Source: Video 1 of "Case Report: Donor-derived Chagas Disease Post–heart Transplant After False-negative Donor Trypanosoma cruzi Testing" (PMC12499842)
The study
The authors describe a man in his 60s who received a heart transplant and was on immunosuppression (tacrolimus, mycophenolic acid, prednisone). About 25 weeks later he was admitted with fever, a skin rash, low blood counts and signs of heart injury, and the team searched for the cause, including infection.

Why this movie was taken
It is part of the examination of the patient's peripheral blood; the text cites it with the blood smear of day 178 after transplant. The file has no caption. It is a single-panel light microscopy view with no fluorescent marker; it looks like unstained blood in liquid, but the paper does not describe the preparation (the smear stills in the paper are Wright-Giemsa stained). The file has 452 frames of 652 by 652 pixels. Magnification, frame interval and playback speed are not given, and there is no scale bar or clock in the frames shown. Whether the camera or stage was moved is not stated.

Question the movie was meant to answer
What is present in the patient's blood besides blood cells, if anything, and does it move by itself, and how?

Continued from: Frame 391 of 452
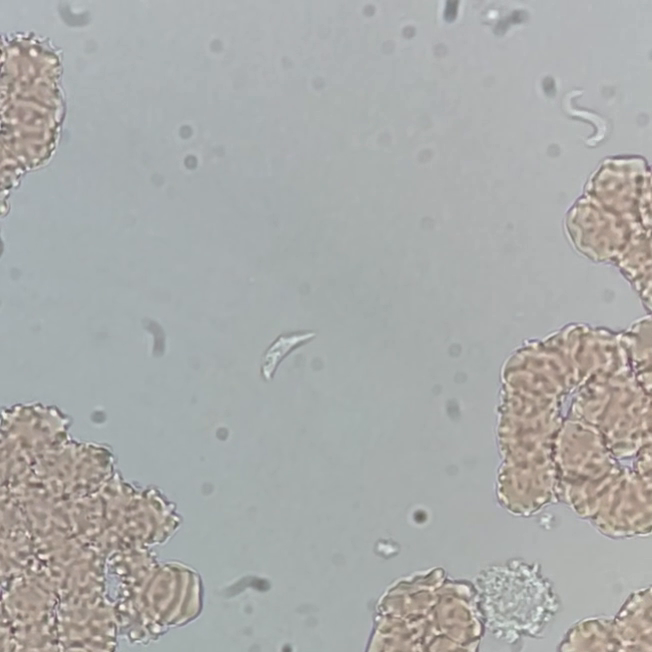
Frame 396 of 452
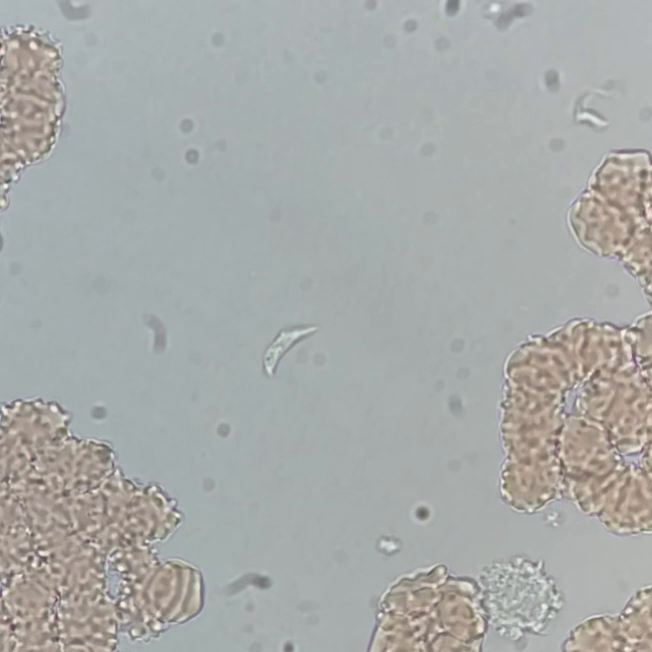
The livelier parasite goes from an extended shape to a tight fold within five frames, without swimming anywhere. Its smooth S first deepens over about two frames while the thin end swings round to point away from the partner cell. The bend nearest the thin end then slides toward the dense end, the cell kinks sharply there, and it ends as a short, dense body with a faint, thin arc curving over it. That arc is probably the anterior end and free flagellum.

The same order, from S to kink with an outstretched thin arm to dense body with an arc, appeared in earlier advances, so this is most likely one stroke of the tip-to-base beat rather than the start of a turn. The dense part looks shorter than before because the body is strongly bent, or because it tilts out of the focal plane.

Once the small shared field shift is discounted, the cell's position hardly changes, as expected for less than one full beat. The second cell keeps its crescent and moves only with the clumps, showing no activity here.

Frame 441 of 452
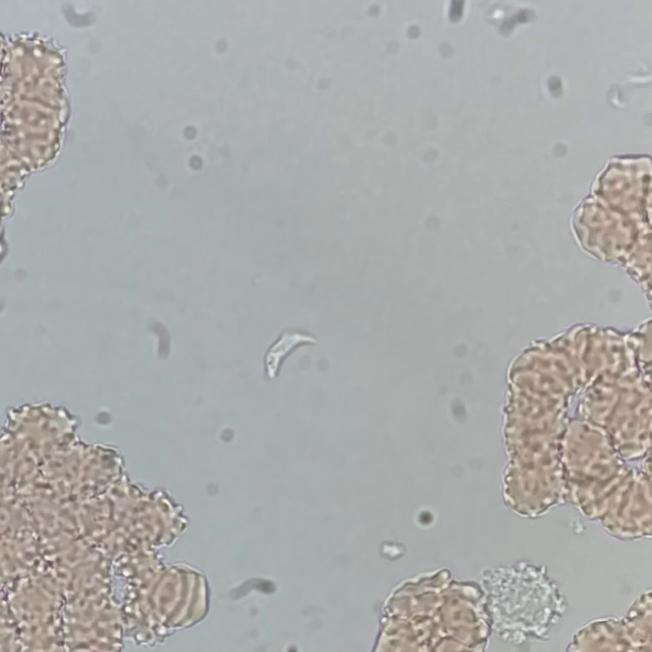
The livelier parasite repeats its beat and makes another uneven advance, ending about two thirds of a body length farther from its partner and partly out of view. It opens from the tight fold into a two-armed Z, an S and a straight thin arm over a kinked body, then folds again; this sequence recurs after about a dozen frames, with one longer pause as an angular C and another as a blurred loop. Bends enter at the thin end and run down to the dense end, as in the earlier runs, and the thin end mostly lies on the leading side, so this again fits flagellum-first propulsion.

Travel comes in steps, with little progress while the C persists. The tiny cluster beneath the large rouleaux drifts steadily for about half a body length, partly in the same direction, so local flow probably contributes. The parasite also moves sideways to that drift, which the cluster does not, and this part is more likely its own.

The second cell bends again in place: its smooth crescent sharpens near mid-interval as the arm nearer the large rouleaux swings round, bringing its ends closer. The clumps show no matching change, so intermittent active bending is again the likelier reading, with rolling still possible.

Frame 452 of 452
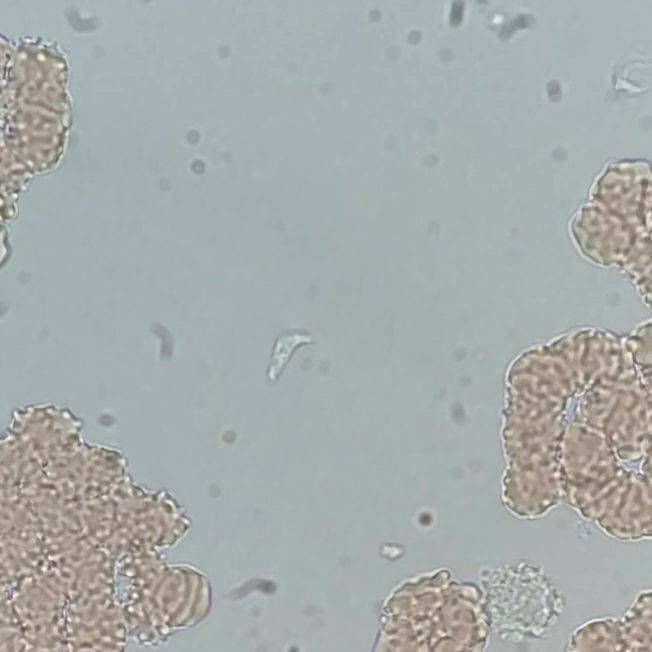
The livelier parasite stays motile to the end but makes little further headway: near the edge of view it completes one more stroke, from its hook-ended form through an angular bend and an S-like curve to a kinked shape, then ends as a short, dense body with a fine arc curving over it. The arc is probably the anterior end and free flagellum. It returns to nearly the shape it had about a dozen frames earlier, so the beat was still running when recording stopped, although part of the cell may lie out of view.

The second cell changes mainly in the last few frames, its smooth crescent becoming angular as the lower arm straightens and the bend sharpens near the upper end. Intermittent bending is plausible, but a slight roll or the small focus change seen at the clump edges could contribute.

Overall, the blood contains at least one self-propelled, probably flagellated protozoan that mixes writhing and turning with short runs, the runs driven by waves from the flagellar tip toward the body. A *T. cruzi* trypomastigote fits the clinical setting, but movement alone cannot establish the species.

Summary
The patient's blood holds two slender, colourless, probably flagellated cells among rouleaux, a leukocyte and probable platelets. The livelier cell bends from the start (frames 1–14), often with several bends at once, as expected if dynein-driven flagellar waves deform a flexible, microtubule-supported body. At first it writhes with little progress, and bends probably run outward from its dense end (frames 57–70, 101–107). From about frame 112 bends enter at the thin tip and run toward the dense end, recurring about every dozen frames, and the cell advances roughly three times faster. Similar tip-to-base phases accompany later runs (frames 215–251, 336–358, 396–441). It reverses orientation around 275–289 and then loses a little ground before resuming. It ends roughly five body lengths from its start, after discounting field shift. The broader, granular cell stays in place and changes shape intermittently, from spindle to crescent, S and hook; around frames 265–285 its bend moves from the thin end to the broad end.

I must weaken one reading. The small round bodies near the parasite are probably stuck to glass, so they do not exclude flow. Plasma does drift: a free platelet cluster moves about two thirds as far overall, mostly in another direction, and a faint particle beside the large rouleaux moves in the parasite's direction, nearly half as far over the same frames (237–446). Flow therefore probably contributes to the travel, but it does not explain the fast runs or the loss of ground.

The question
The movie answers it in large part. Besides blood cells, the blood contains at least one live, motile organism. Its rapid folding and reopening beside cells that keep their shape clearly shows self-generated bending. A fine thread continuous with a denser body (frames 215, 285–289, 326–332, 358) supports a free flagellum. During runs the thin end mostly leads and waves travel tip to base, the pattern by which *T. cruzi* epimastigotes swim (PMC7522242). Self-propulsion is well supported, though the share due to flow is not measured. The second cell is probably the same kind of organism, with uncertain activity. *Trypanosoma cruzi* trypomastigotes fit the form and setting, but no kinetoplast or undulating membrane is resolved. Species needs stained morphology, PCR or sequencing.

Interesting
1. The two cells differ in build and vigour: one thin and restless, one broad, granular and nearly stationary (frames 1, 251, 358). *T. cruzi* blood trypomastigotes are known to include slender and broad forms, but damage or adhesion could also explain this. Confidence is low with two cells. Measure width and speed in many cells, with viability dye and kinetoplast staining.

2. The livelier cell seems to switch its flagellar wave: base to tip while it writhes, a pause as an arch (frames 107–111), then tip to base as it sets off. In *T. cruzi* epimastigotes, switching between these beats aids reorientation (PMC7522242). Confidence is good for tip-to-base waves in the runs and moderate for the reversed strokes, since the cell also folds out of plane. High-speed imaging with calibrated time, and free beads to subtract flow, would test it.

3. The leukocyte stays round beside its red-cell clump, with no visible crawling or polarisation toward either parasite-like cell. It may be unstimulated, damaged or impaired by cold or drugs. Confidence is high for the lack of visible crawling, very low for the cause. Image fresh, warmed blood with a viability dye and a chemoattractant, against control blood.

